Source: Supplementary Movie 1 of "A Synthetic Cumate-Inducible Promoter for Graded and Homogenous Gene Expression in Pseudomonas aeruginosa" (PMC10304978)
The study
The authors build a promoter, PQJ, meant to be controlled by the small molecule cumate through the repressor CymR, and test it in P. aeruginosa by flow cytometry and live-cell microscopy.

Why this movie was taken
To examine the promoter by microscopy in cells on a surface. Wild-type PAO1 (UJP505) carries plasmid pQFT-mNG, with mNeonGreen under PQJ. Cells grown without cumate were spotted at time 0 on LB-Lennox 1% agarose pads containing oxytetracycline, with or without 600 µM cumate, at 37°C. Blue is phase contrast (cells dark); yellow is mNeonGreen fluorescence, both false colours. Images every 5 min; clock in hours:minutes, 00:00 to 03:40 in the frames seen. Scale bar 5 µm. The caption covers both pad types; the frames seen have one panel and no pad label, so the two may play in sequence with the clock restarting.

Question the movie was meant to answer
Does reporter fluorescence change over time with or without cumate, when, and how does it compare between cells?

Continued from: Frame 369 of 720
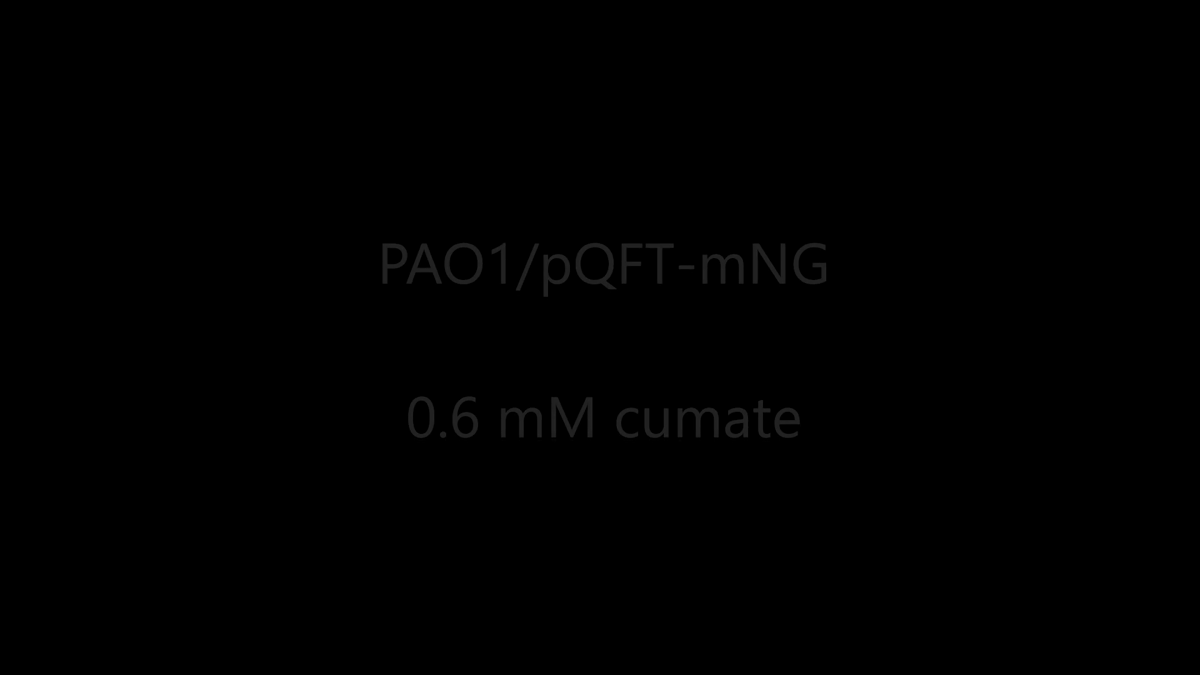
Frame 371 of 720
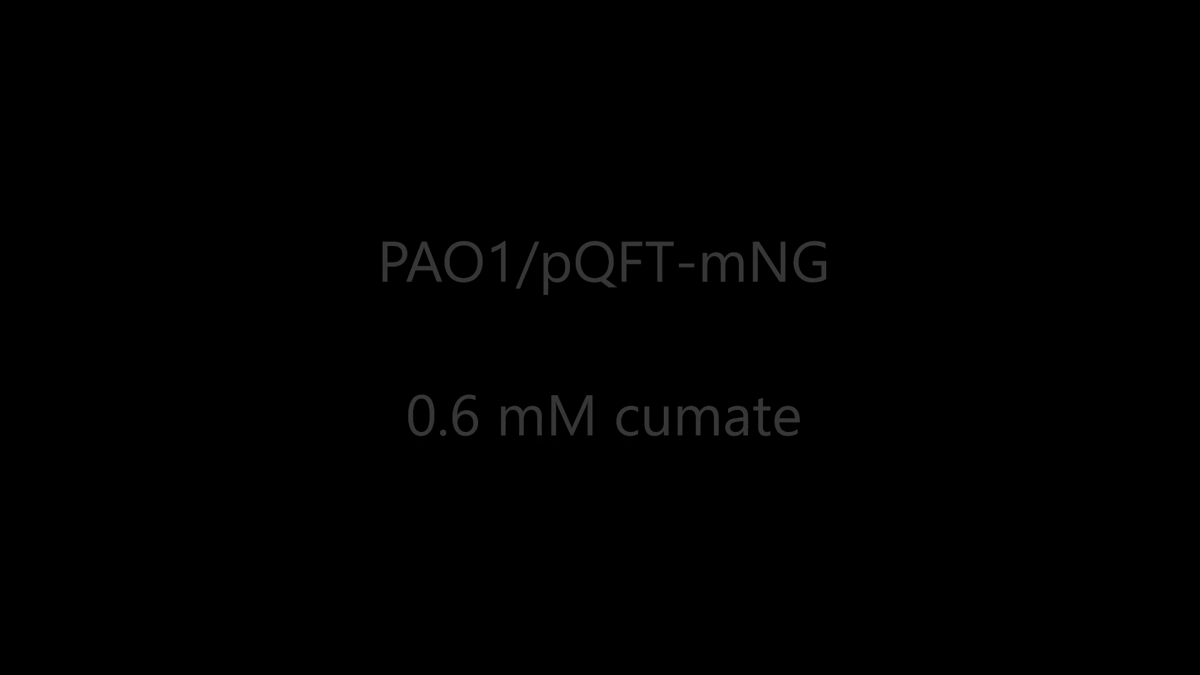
No cells are in view and no biological time has been recorded, because the title card for the PAO1 cumate condition is only fading in. The interval therefore adds no evidence about whether cumate releases CymR from PQJ, and the comparison with the silent population still waits on the first cells from the 600 µM pad.

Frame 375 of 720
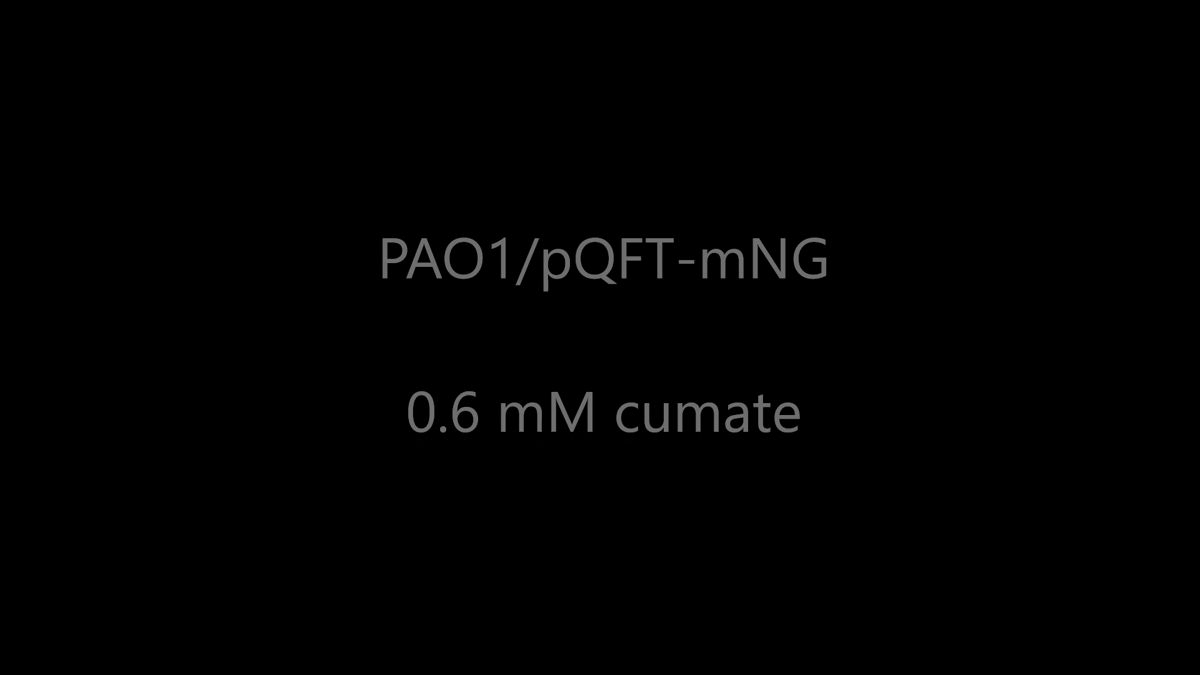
The cells of the cumate condition have still not appeared: only the title card naming PAO1/pQFT-mNG on 0.6 mM cumate is shown, so no biological time has passed. This interval says nothing new about whether cumate lifts CymR from PQJ, and the silent population remains the only evidence on the promoter so far.

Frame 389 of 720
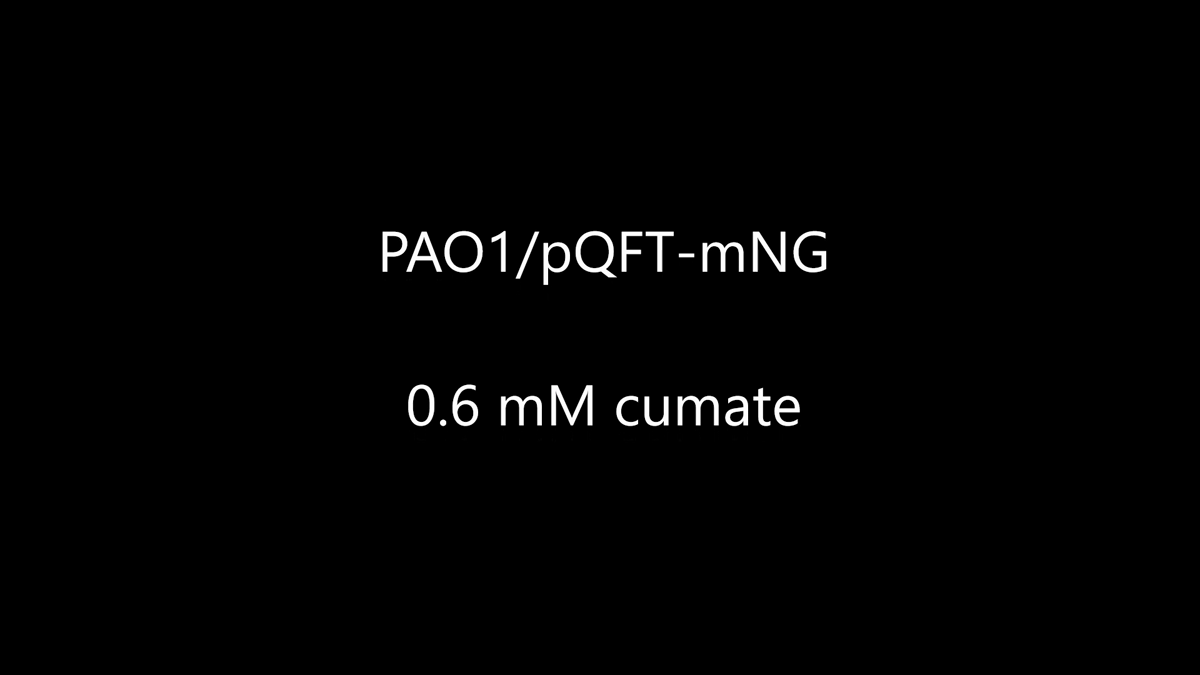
No cells are in view yet: the title card for PAO1/pQFT-mNG on 0.6 mM cumate has only become fully legible, so no biological time has passed and the state of PQJ in the induced population is still unknown. Whether cumate frees the promoter from CymR, how soon, and how evenly between cells all remain to be read from the sequence that follows, with the silent population as its comparison.

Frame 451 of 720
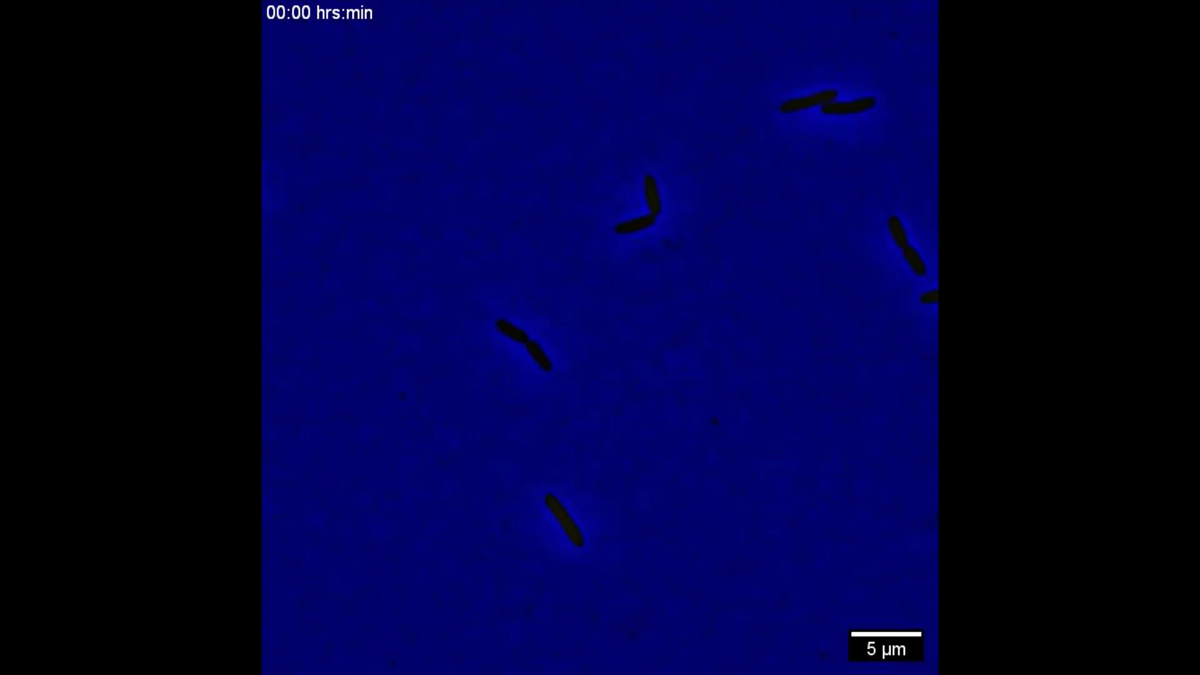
The cumate-treated cells enter at 00:00 with PQJ barely on. Their interiors hold a trace of mNeonGreen-channel signal, very faint but several times that of the control cells, which stayed at the display floor to 03:40. It differs about threefold between founders, strongest in the single rod and weakest in the pair nearest it, and such differences suit the first mNeonGreen accumulating better than a uniform background. Contact with cumate before the first image would allow this, although leak or different display scaling cannot be excluded. Most of the mRNA, protein and mature chromophore has still to accumulate.

The starting cells resemble the control's in growth state. Two pairs are joined end to end at deep constrictions, so they are finishing division. Another is sharply bent at its junction, and a fourth has sisters overlapping at their poles, both probably after recent separation. A single rod over 4 µm long is probably nearer its next division. With similarly growing, nearly dark cells, any later divergence in brightness can be more confidently attributed to cumate, provided imaging and display settings match.

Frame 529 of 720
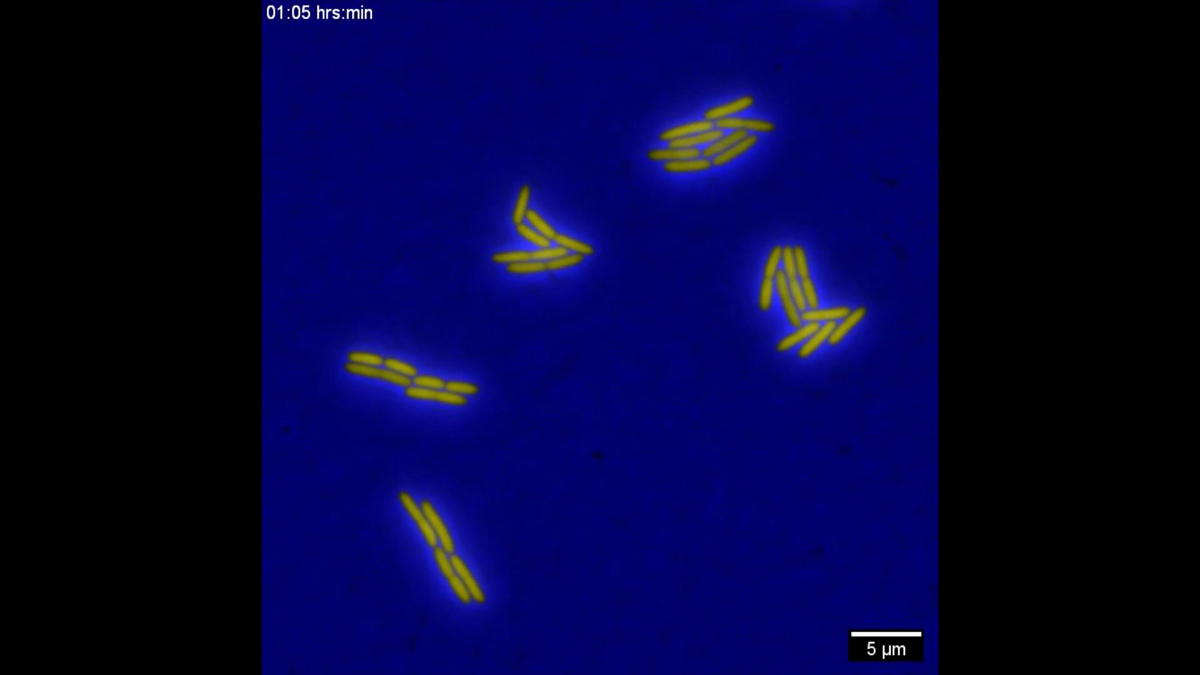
The cells have switched PQJ on, as expected if cumate has entered them and freed the promoter from CymR. mNeonGreen climbs from 00:05, is clear in most cells by 00:20 and bright in every cell by 01:05, a time when the control was dark. This supports reading the control's darkness as repression rather than a failed reporter. The short lag implies rapid cumate uptake and chromophore maturation, although exposure before the first image could shorten it.

The lineages differ in timing and keep the order they showed at 00:00. Daughters of the single rod lead, the pair above them lags, and the sisters of the bent pair differ, one clearly brighter than the other. The leaders are about 1.6 times the laggards at 00:30 but within about 15% at 01:05, because the leaders level off near 01:00 while the laggards keep climbing. Uptake, CymR level or plasmid copy number therefore probably affected onset more than final output. Most lineages still gain about a tenth between 00:55 and 01:05, so dilution is slowing the rise but has not yet stopped it.

That lagging pair reaches eight cells by 01:05, and cell area doubles about every 35 minutes here as in the control, so expression imposes no obvious growth cost.

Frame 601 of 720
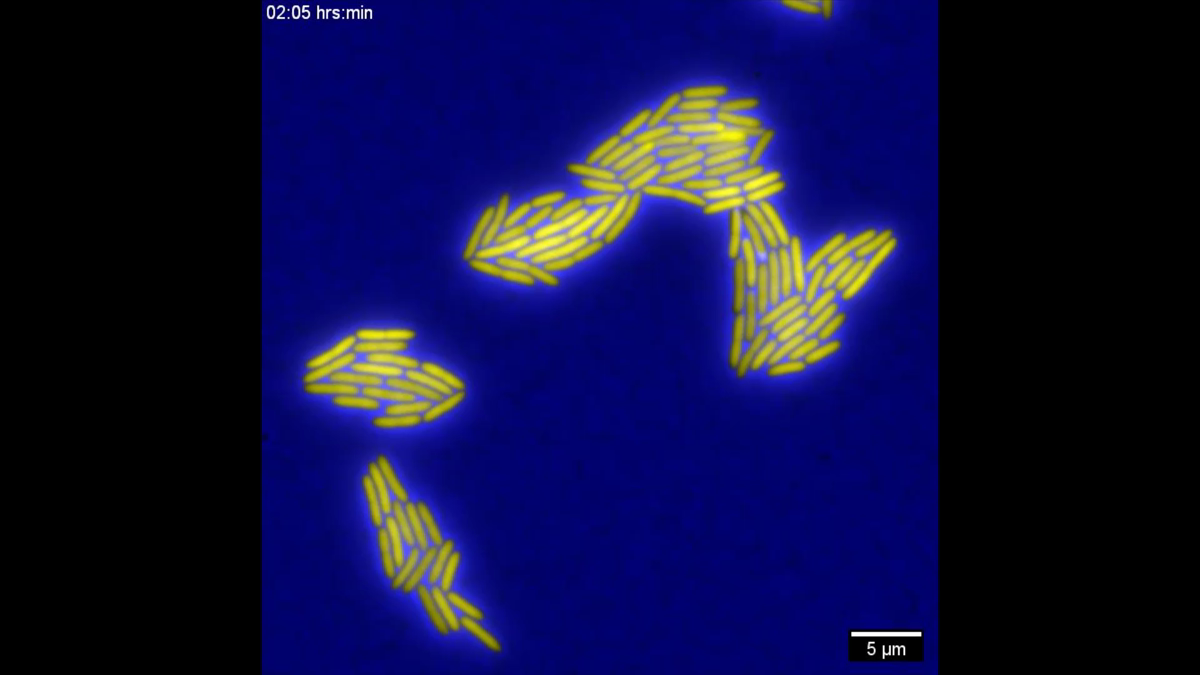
The cells stay induced and keep gaining mNeonGreen, more slowly than before. Displayed brightness rises about 40% in rods packed inside the colonies but only about a tenth in rods at exposed edges, so glow from crowded neighbours probably supplies much of the increase, and synthesis from open PQJ outruns dilution only modestly.

Every cell stays on, but output diverges moderately. A few rods along the lower rim of the uppermost colony stay brighter than their neighbours from about 01:45 to 02:05, while some touching cells are dimmer. Because stable protein and plasmids pass to daughters, lineages probably inherit such differences. The lineage that switched on first is now the dimmest, so early onset did not bring high final output, though its narrow colony also collects less neighbouring glow. One intense patch inside the uppermost colony may be overlapping cells.

Growth is nearly the same in all lineages: cell area in each colony doubles about every 36 to 39 minutes, and the lagging eight-cell lineage reaches about 17 large cells, three times its earlier area. Expression therefore still shows no visible cost.

Three expanding colonies join by 02:05. Most rods remain in compact rafts, with less streaming than in the control at this age, so twitching is probably delayed or weaker here.

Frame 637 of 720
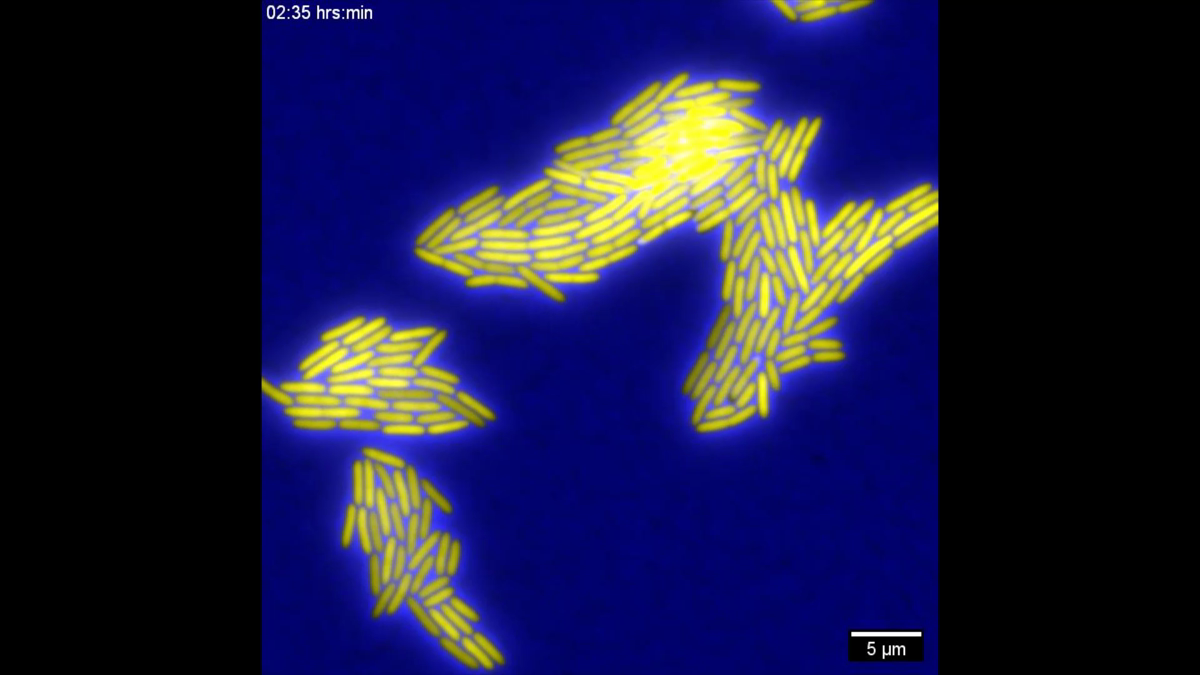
The cells in the uppermost colony are being forced into a second layer while PQJ stays on. The intense patch grows steadily from a rod or two at 02:05 to a broad area of overlapping rods by 02:35. This supports overlap over unusually strong expression: fluorescence from stacked cells adds up, so brightness there no longer reports mNeonGreen per cell. The control stacked only after filling its pad, whereas these cells stack beside open pad. Compact growth probably builds pressure in the interior until some cells slip over others, a pressure twitching dispersal could have relieved.

Flat, single-layer rods brighten by only about 5% and rods at exposed edges hardly at all, so mNeonGreen synthesis is now close to balance with dilution. All remain on, but unevenly: an end-to-end bright pair in the right-hand colony sits among dimmer neighbours, consistent with inherited differences, and the lowest colony stays dimmer overall. The two separate colonies each enlarge about 1.6-fold in 30 minutes, a doubling time near 40 minutes, so growth remains fast. Larger rearrangements at 02:35 may mark increasing twitching.

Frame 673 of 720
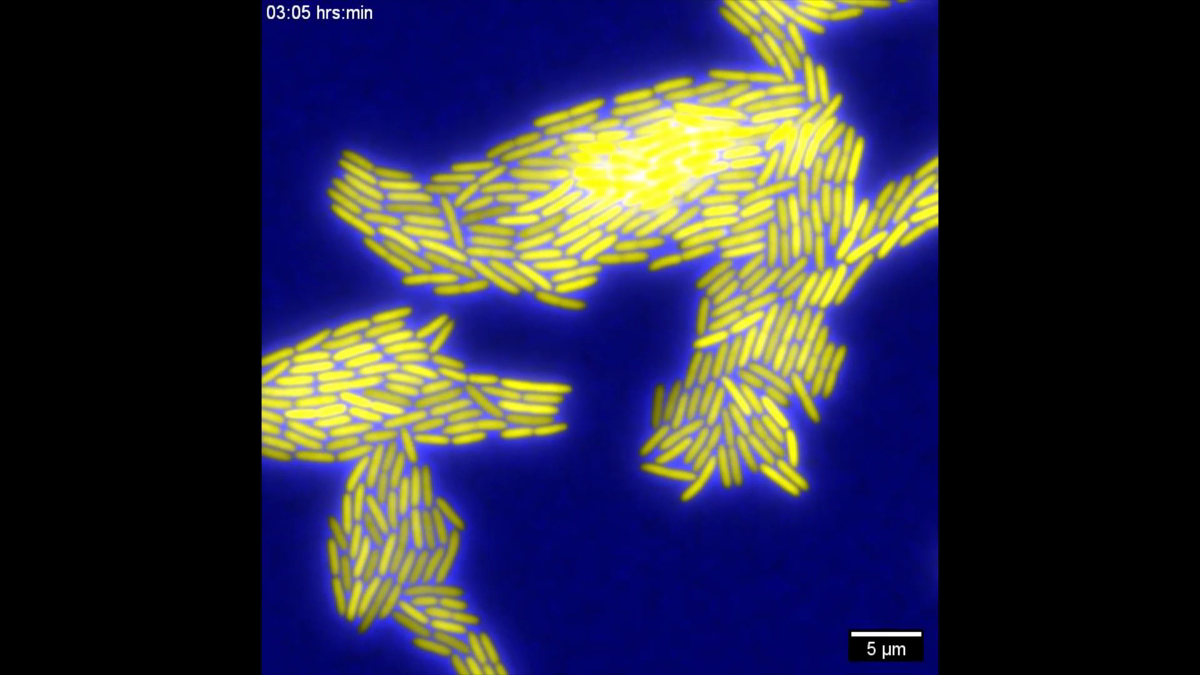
The cells are loosening their compact rafts and moving over the pad as PQJ stays on, so the twitching that seemed weak here is probably delayed rather than absent. The two left-hand colonies touch by 02:45, and between 03:00 and 03:05 a file of cells bridges the gap of several micrometres above the uppermost colony, too fast for elongation. At 02:50 a dark rod beside a displaced pale twin is probably one cell that moved between the two exposures, not a non-expresser.

The second layer keeps growing. A separate overlap begins at 02:40 and merges with the main patch by 02:50, and crossed rods appear where domains meet by 03:05. Continued growth probably still squeezes out interior cells faster than movement relieves them.

Flat, single-layer rods brighten little if at all, so mNeonGreen synthesis may now be nearly balanced by dilution. All remain on, with bright and dim rods still side by side.

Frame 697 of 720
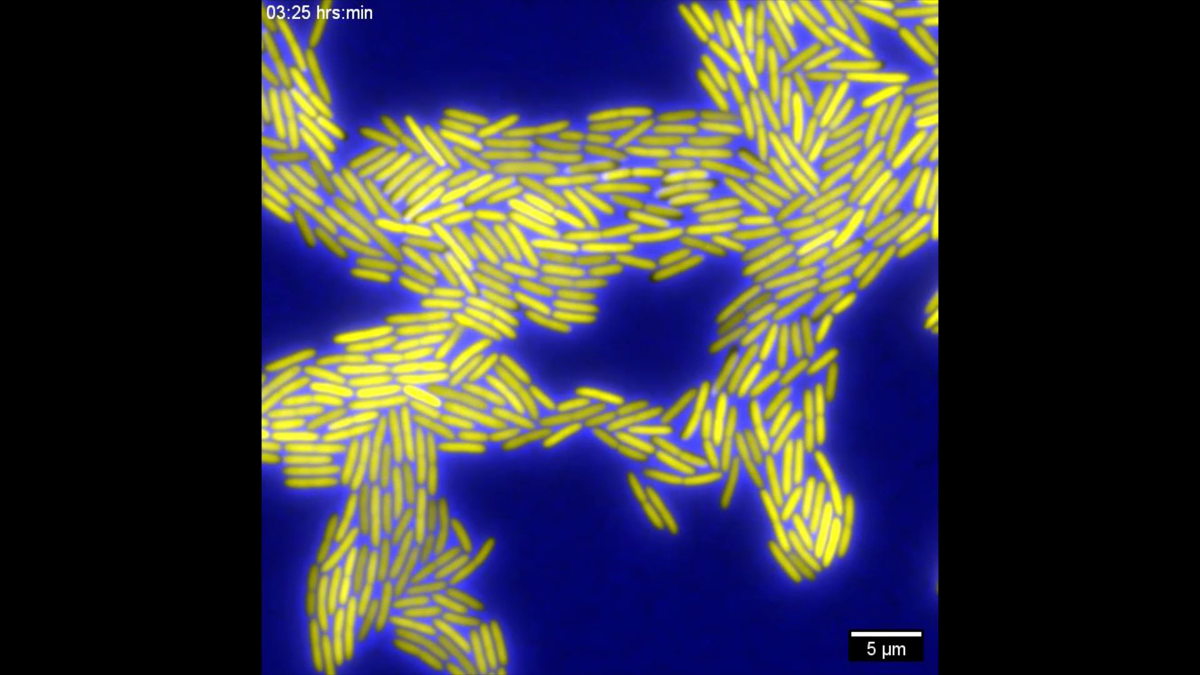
The cells relieve their crowding by spreading: the second layer collapses back into a single one while PQJ stays on. The stack shrinks by 03:15 and is gone by 03:20, as the colony's arms lengthen and its rods reorient. Pilus-driven twitching has probably opened space for the upper cells to drop into, reversing the earlier balance in which growth outran relief, though some may have crawled away. Rods in that area now look no brighter than others, confirming that the glow came from overlap, not exceptional PQJ output.

By 03:25 cells link the colonies broadly at the left and by a narrow stream across the middle, enclosing bare pad. Dark-edged rods with pale ghosts have probably moved between exposures, a sign of active motion.

All cells still contain mNeonGreen, with bright and dim rods now mixed. Rods along the upper band look slightly dimmer, perhaps from losing their neighbours' glow or from dilution, so accumulation has probably stopped.

